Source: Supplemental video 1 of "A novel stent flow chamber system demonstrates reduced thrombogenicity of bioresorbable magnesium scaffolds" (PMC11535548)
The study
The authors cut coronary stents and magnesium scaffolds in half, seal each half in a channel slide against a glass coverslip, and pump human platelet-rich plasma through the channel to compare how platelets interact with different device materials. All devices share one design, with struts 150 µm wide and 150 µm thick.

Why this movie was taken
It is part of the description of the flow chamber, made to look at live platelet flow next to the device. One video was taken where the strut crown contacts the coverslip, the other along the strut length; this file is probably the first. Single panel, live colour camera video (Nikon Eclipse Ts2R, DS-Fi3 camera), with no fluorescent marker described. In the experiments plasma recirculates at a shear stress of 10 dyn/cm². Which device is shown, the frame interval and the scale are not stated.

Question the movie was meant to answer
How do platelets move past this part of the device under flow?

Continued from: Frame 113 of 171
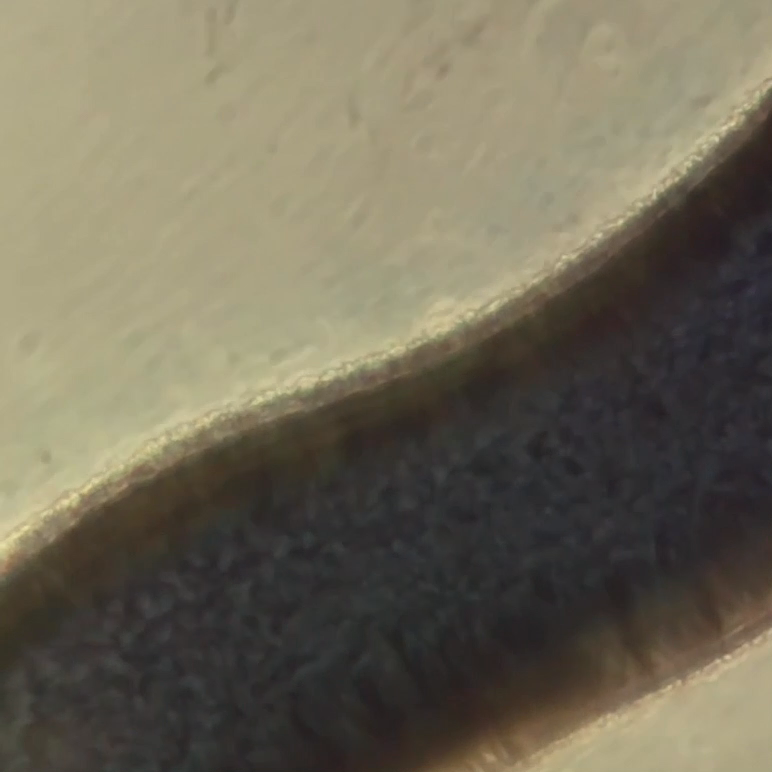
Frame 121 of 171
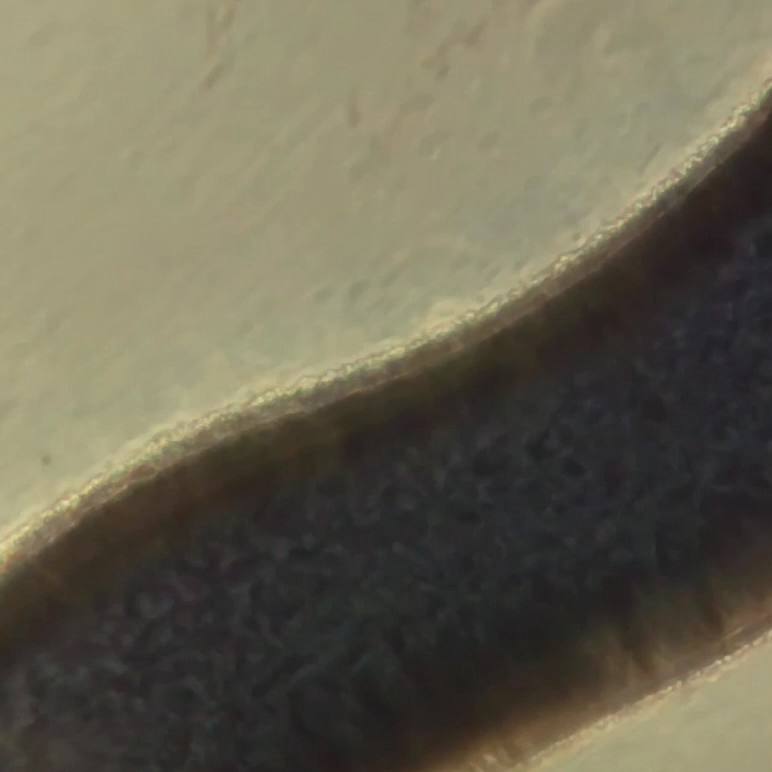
Platelets keep passing the strut without lasting capture, at speeds that depend on where they are. Compact oval marks between the steep wall and the slight projection can be followed over neighbouring frames in steps of about 5–6 µm, while cells beside the bulging stretch cover about 15 µm. Plasma is therefore slower in the inward curve than along the outward one. Dark specks still slide along the steep rim at 1–2 µm per frame, and others follow them.

My emphasis on GPIb tethers may be too narrow. If plasma viscosity is about 1.2 mPa·s, 10 dyn/cm² corresponds to a shear rate of roughly 800 s⁻¹. In other work, platelets at shear rates from 50 to 1500 s⁻¹ adhere to surface fibrinogen, and blocking αIIbβ3 nearly abolishes this (PMC1802753), although local shear beside this strut is unknown.

The projection and the dark spot off the bulging wall neither move with the flow nor clearly grow, so neither route has produced visible recruitment.

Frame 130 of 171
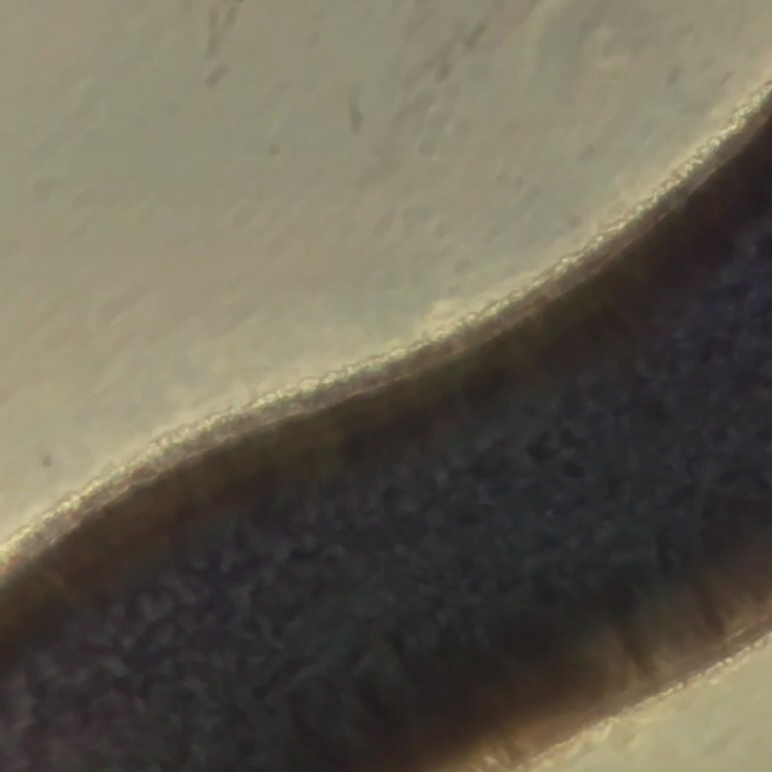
Flow keeps moving cells along the strut, and none is visibly captured. Those off the steeper wall advance about 6 µm per frame, which is why none has a match in the same place one frame later. A single dark speck stays on the steep rim for the second half of the interval, sliding about 2 µm per frame in the same direction. It is larger in its effect than a passing cell, because contact with the wall lasts, but it does not stop.

I may have assigned the rounded marks to platelets too readily. If the dark band is 150 µm wide, many span roughly 6–8 µm, two to three times a single platelet. Defocus or motion could enlarge a platelet, but small aggregates or a few red cells left in the plasma also fit. The field also dims and the fixed marks darken, so better contrast may explain part of their increase.

The slight projection and the dark spot off the bulging wall persist without clear growth, so platelet recruitment remains undetected.

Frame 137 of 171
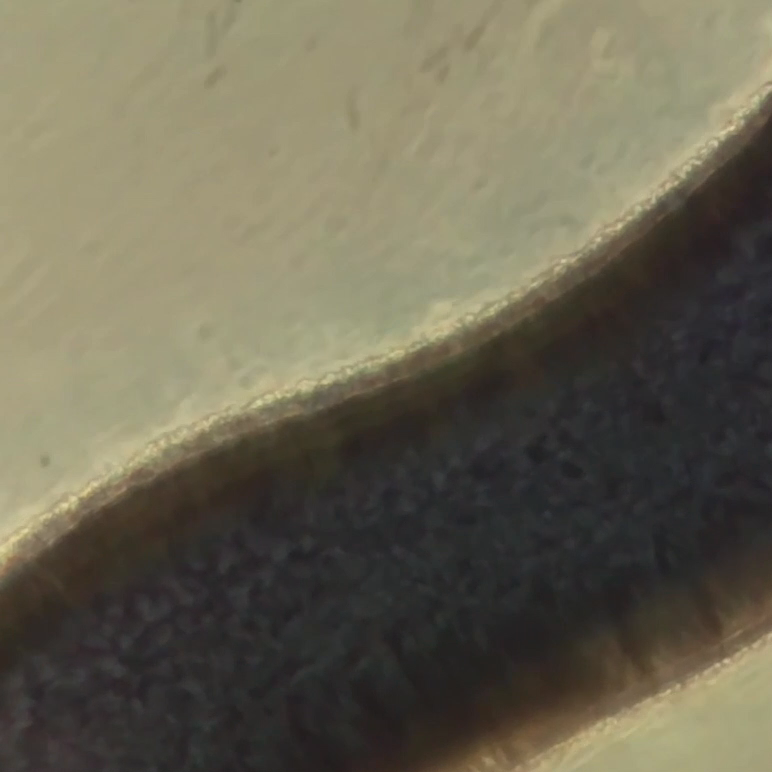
Platelets keep streaming past the strut, and those off the bulging wall are now among the clearest to follow. One compact mark crosses from the slight projection side onto the bulging stretch over the last three frames, advancing about 18–21 µm per frame close to the wall. Others take similar steps. So compact shape does not mean slow or tethered here: these cells move faster than similar-looking ones beside the steep stretch, as expected where flow bends around an outward curve.

Streaks also pass obliquely, often as paired light and dark lines that probably outline moving cells. They appeared while the field was still dim, so better contrast alone does not explain the change in visible cells.

A small dark mark farther out holds its place, with varying contrast, alongside the other fixed marks. It may be a platelet held on the coverslip, or dirt. Along the steep rim the marks still creep only 1–1.5 µm per frame, and the slight projection shows no clear growth.

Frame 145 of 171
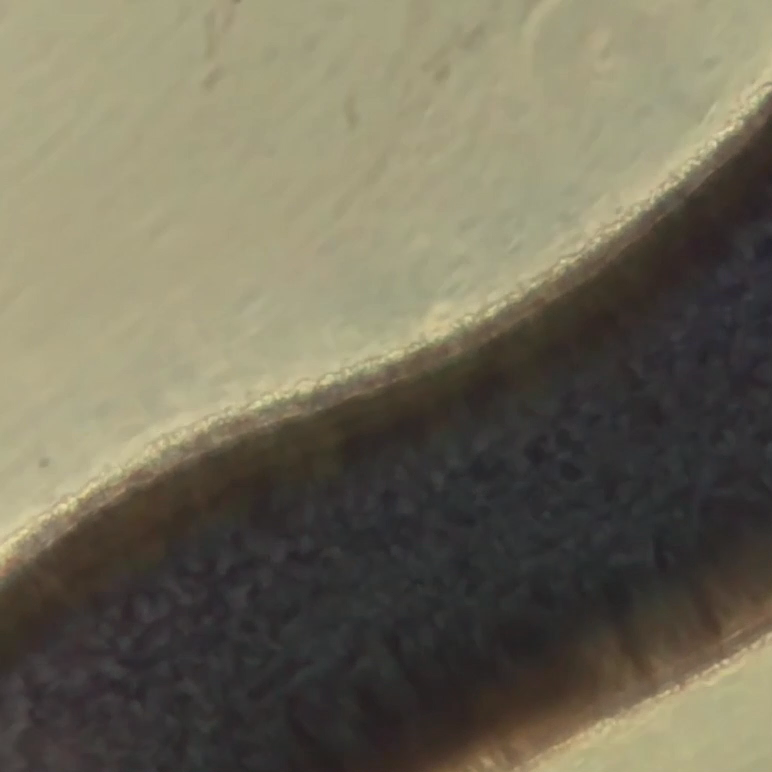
Platelets keep being carried past the strut. The compact marks off the bulging wall do have matches: one runs along this stretch for several frames, about 15–18 µm each time, staying close to the edge. Beside the steep stretch a larger, bright body hurries past at about 15 µm per frame, while small specks on the rim creep only 1–2 µm. Near the wall, then, speed varies about tenfold, probably because cells lie at different depths or distances from the surface.

Long, paired light and dark streaks cross the same plasma, running more steeply than the nearby wall, as cells farther out generally do.

The small dark mark farther out fades at the end but keeps its place, as the other fixed marks do. A detaching platelet should have moved off, so varying contrast is likelier.

The slight projection gains nothing visible. In other work, platelets on fibrinogen accumulate over 15 seconds to 5 minutes (PMC1802753); without a known frame interval, this movie may simply be too short.

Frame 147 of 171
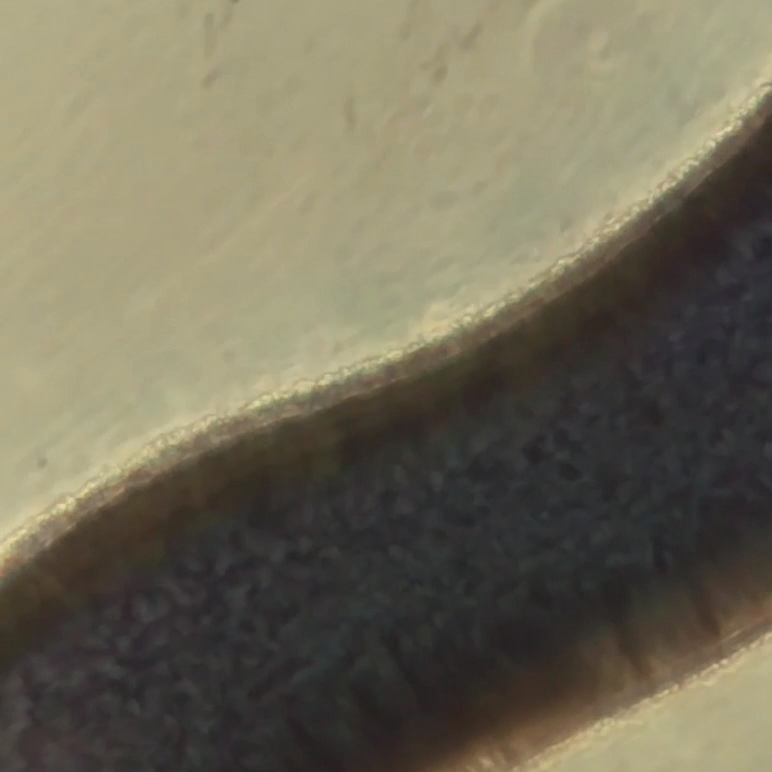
Platelets are still being carried past the strut, and the streaks give a rough idea of how unevenly they travel. A dark, oblique streak crosses the plasma just off the bulging wall for one frame and is gone in the next. A longer, pale one then appears farther out, steeper than the nearby wall. If the dark band is 150 µm wide, these span roughly 30 and 50 µm. If each is one cell blurred during the exposure, the outer cell moved faster, as a velocity gradient away from the strut would predict. Two streaks at unknown depths cannot establish that gradient alone, and the longer one may be two cells in line.

At the other extreme, a small dark speck on the steep rim moves only 2–3 µm per frame, roughly twentyfold less. It keeps contact with the edge, or nearly so, without stopping. The beaded rim, the slight projection and the dark spot off the bulging wall gain nothing visible, so firm capture is still not seen.

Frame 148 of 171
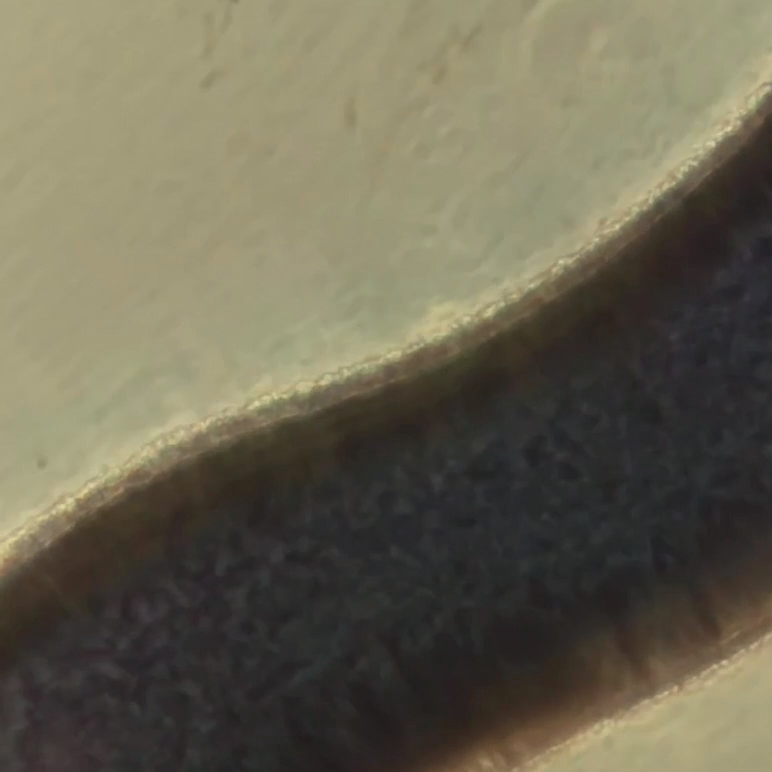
Flow has carried away whatever made the long pale streak: it is gone after one frame interval, and no streak off the bulging wall can be paired with it. That supports a fast cell, or two in line, rather than an anchored fibrin strand, but gives no second position from which to measure its speed.

Slower objects can be followed. The small dark speck on the steeper rim has slid about 2.4 µm along the edge, at the pace it kept over the previous frames, so it is the same one moving on. Another on the rim toward the bulging stretch advances about 8 µm. Both move downstream along the strut, and the faster one lies where plasma is generally faster, so wall drag could set both speeds without any bond.

Off the steeper wall, several rounded and curved outlines have appeared, probably platelets, small clusters or residual red cells. The field has dimmed, so better contrast may contribute. The slight projection does not grow, leaving capture undetected.

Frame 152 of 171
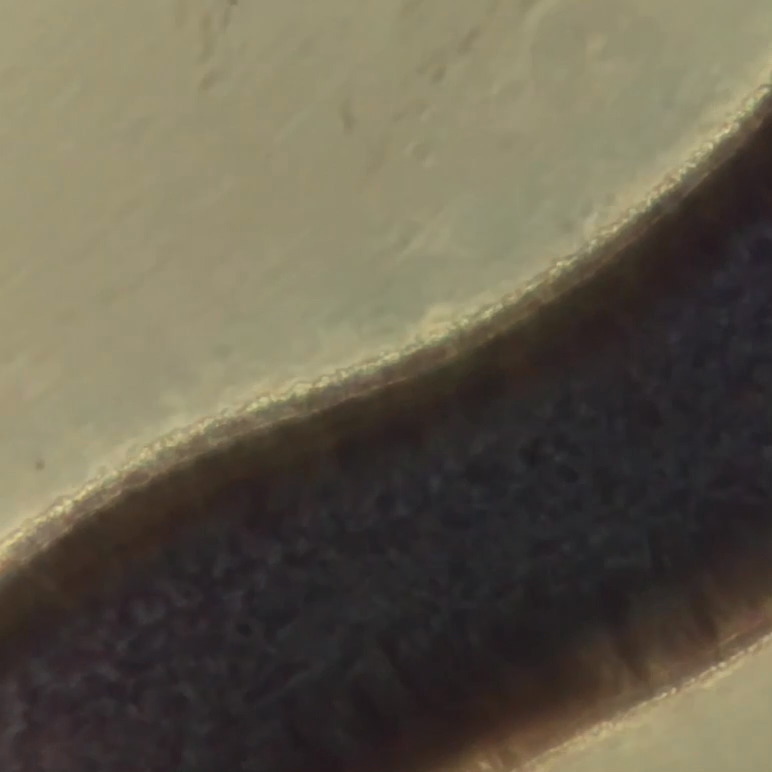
Flow still carries platelets past the strut without visible capture, and single cells now show its direction plainly. Over the last three frames, a dark oval mark near the wall shifts from beside the slight projection toward the bulging stretch, and a second mark ahead of it does the same. Each step is roughly 10–14 µm, taking the dark band as 150 µm wide, and the leading cell takes the longer steps. This agrees with the shared drift of cells seen since the start, so chance look-alikes are unlikely. The marks could be platelets or small clusters.

On the steep rim, the speck followed through the last notes slides on at about 2.4 µm per frame. Elsewhere, oblique streaks appear, largely vanish, return and thin out again, so faster cells still pass unmatched.

A faint dark spot farther out keeps its place, like the other fixed marks. The rim and projection show no lasting growth.

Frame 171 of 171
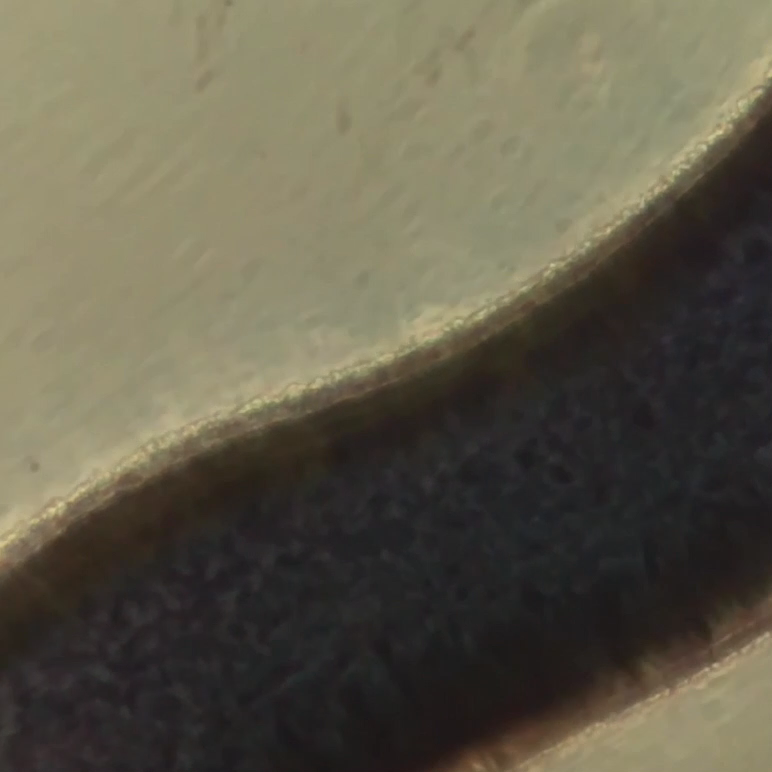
Platelets are still streaming past the strut as the movie ends, with no lasting capture visible. Their direction is unchanged, from the steep stretch toward the bulging one. Cells close to the wall can be followed in steps of about 6 µm, while specks on the steep rim itself slide only 1–2 µm per frame. Rounded outlines crowd the plasma off the steeper wall for a time, and fine parallel streaks cross the open plasma farther out, where cells are faster.

The slight projection looks fuller partway through, then flatter again, so it shows no progressive recruitment. Dimming along the far margin is probably lighting, not deposit.

The strut and the fixed marks have shifted in the same direction but by unequal amounts, the strut by about 2.6 µm and marks farther out by about 1.5 µm. The marks are therefore not dirt on the camera and probably lie at another depth, as held platelets or debris on the glass.

Overall, the visible behaviour is transit, with slow creeping at the edge. Single-platelet adhesion, especially on the opaque strut face, cannot be excluded.

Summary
Platelets suspended in plasma meet a device strut that can adsorb fibrinogen and von Willebrand factor. In other work, platelets bind these through GPIb and αIIbβ3, then activate and recruit more; flow both delivers cells and pulls them away. Here transit dominates from frame 1 to 171, in one direction: from the steep, inward-curving stretch, past the slight projection, toward the bulging one. If the dark band is 150 µm wide, cells within a few tens of micrometres of the steep wall advance about 7–10 µm per frame, and those off the bulging stretch or in the open plasma about 18–20 µm. Small dark bodies on the steep rim creep only 1–3 µm per frame, some for tens of frames (1–40, 82–101, 96–119). Around frames 107–109 the streaks lose and then change their alignment across the whole view, probably a brief flow disturbance. The beaded rim and the slight projection show no progressive growth. The strut and fixed marks drift the same way by unequal amounts, so the marks probably lie in the chamber at another depth. The frame interval is unknown.

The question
Largely answered for visible cells. They move past this part of the device in a steady direction, slower near the steep wall and faster along the bulge, without lasting capture. Near-wall cells can be followed between frames (135–137, 137–140, 150–152), and shared shifts appear throughout. Paths are nearly parallel to the wall beside the bulge but steeper farther out and along the steep stretch. Absolute speed is unknown without a frame interval. The view shows a gently curving length of strut, whereas the companion movie shows a tight crown bend. This file is therefore probably the strut-length video, described as laminar-like, despite its file order. No progressive growth is visible, but single-platelet adhesion, especially on the opaque strut face, could go unseen.

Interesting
1. Dark bodies slide along the steep rim at 1–3 µm per frame; one stays almost still in frames 50–55, then moves on. They could be rolling on short-lived bonds or merely dragged in the slow layer at the wall. The movement is well supported, its cause is not. On von Willebrand factor platelets roll at a few µm per second in other work (PMC5527092), so the true frame interval would help decide. Repeat with GPIb or αIIbβ3 blocked; drag would persist, rolling would not.

2. Cell paths meet the steep stretch at an angle but run along the bulge, and speed is lower in the inward curve. This recess may therefore receive more wall contacts. Confidence in the paths is moderate, and depth is unknown. Track labelled platelets in several focal planes, compare with simulated flow, and map later adhesion onto the two stretches.

3. Many rounded marks span 6–8 µm, and a body followed in frames 39–44 is about 11 µm long, too large for one platelet. Small aggregates, residual red cells and defocus are possible. The size is moderately certain, the identity is not. Label platelets for CD41 and red cells for glycophorin A, and count both in the input plasma.

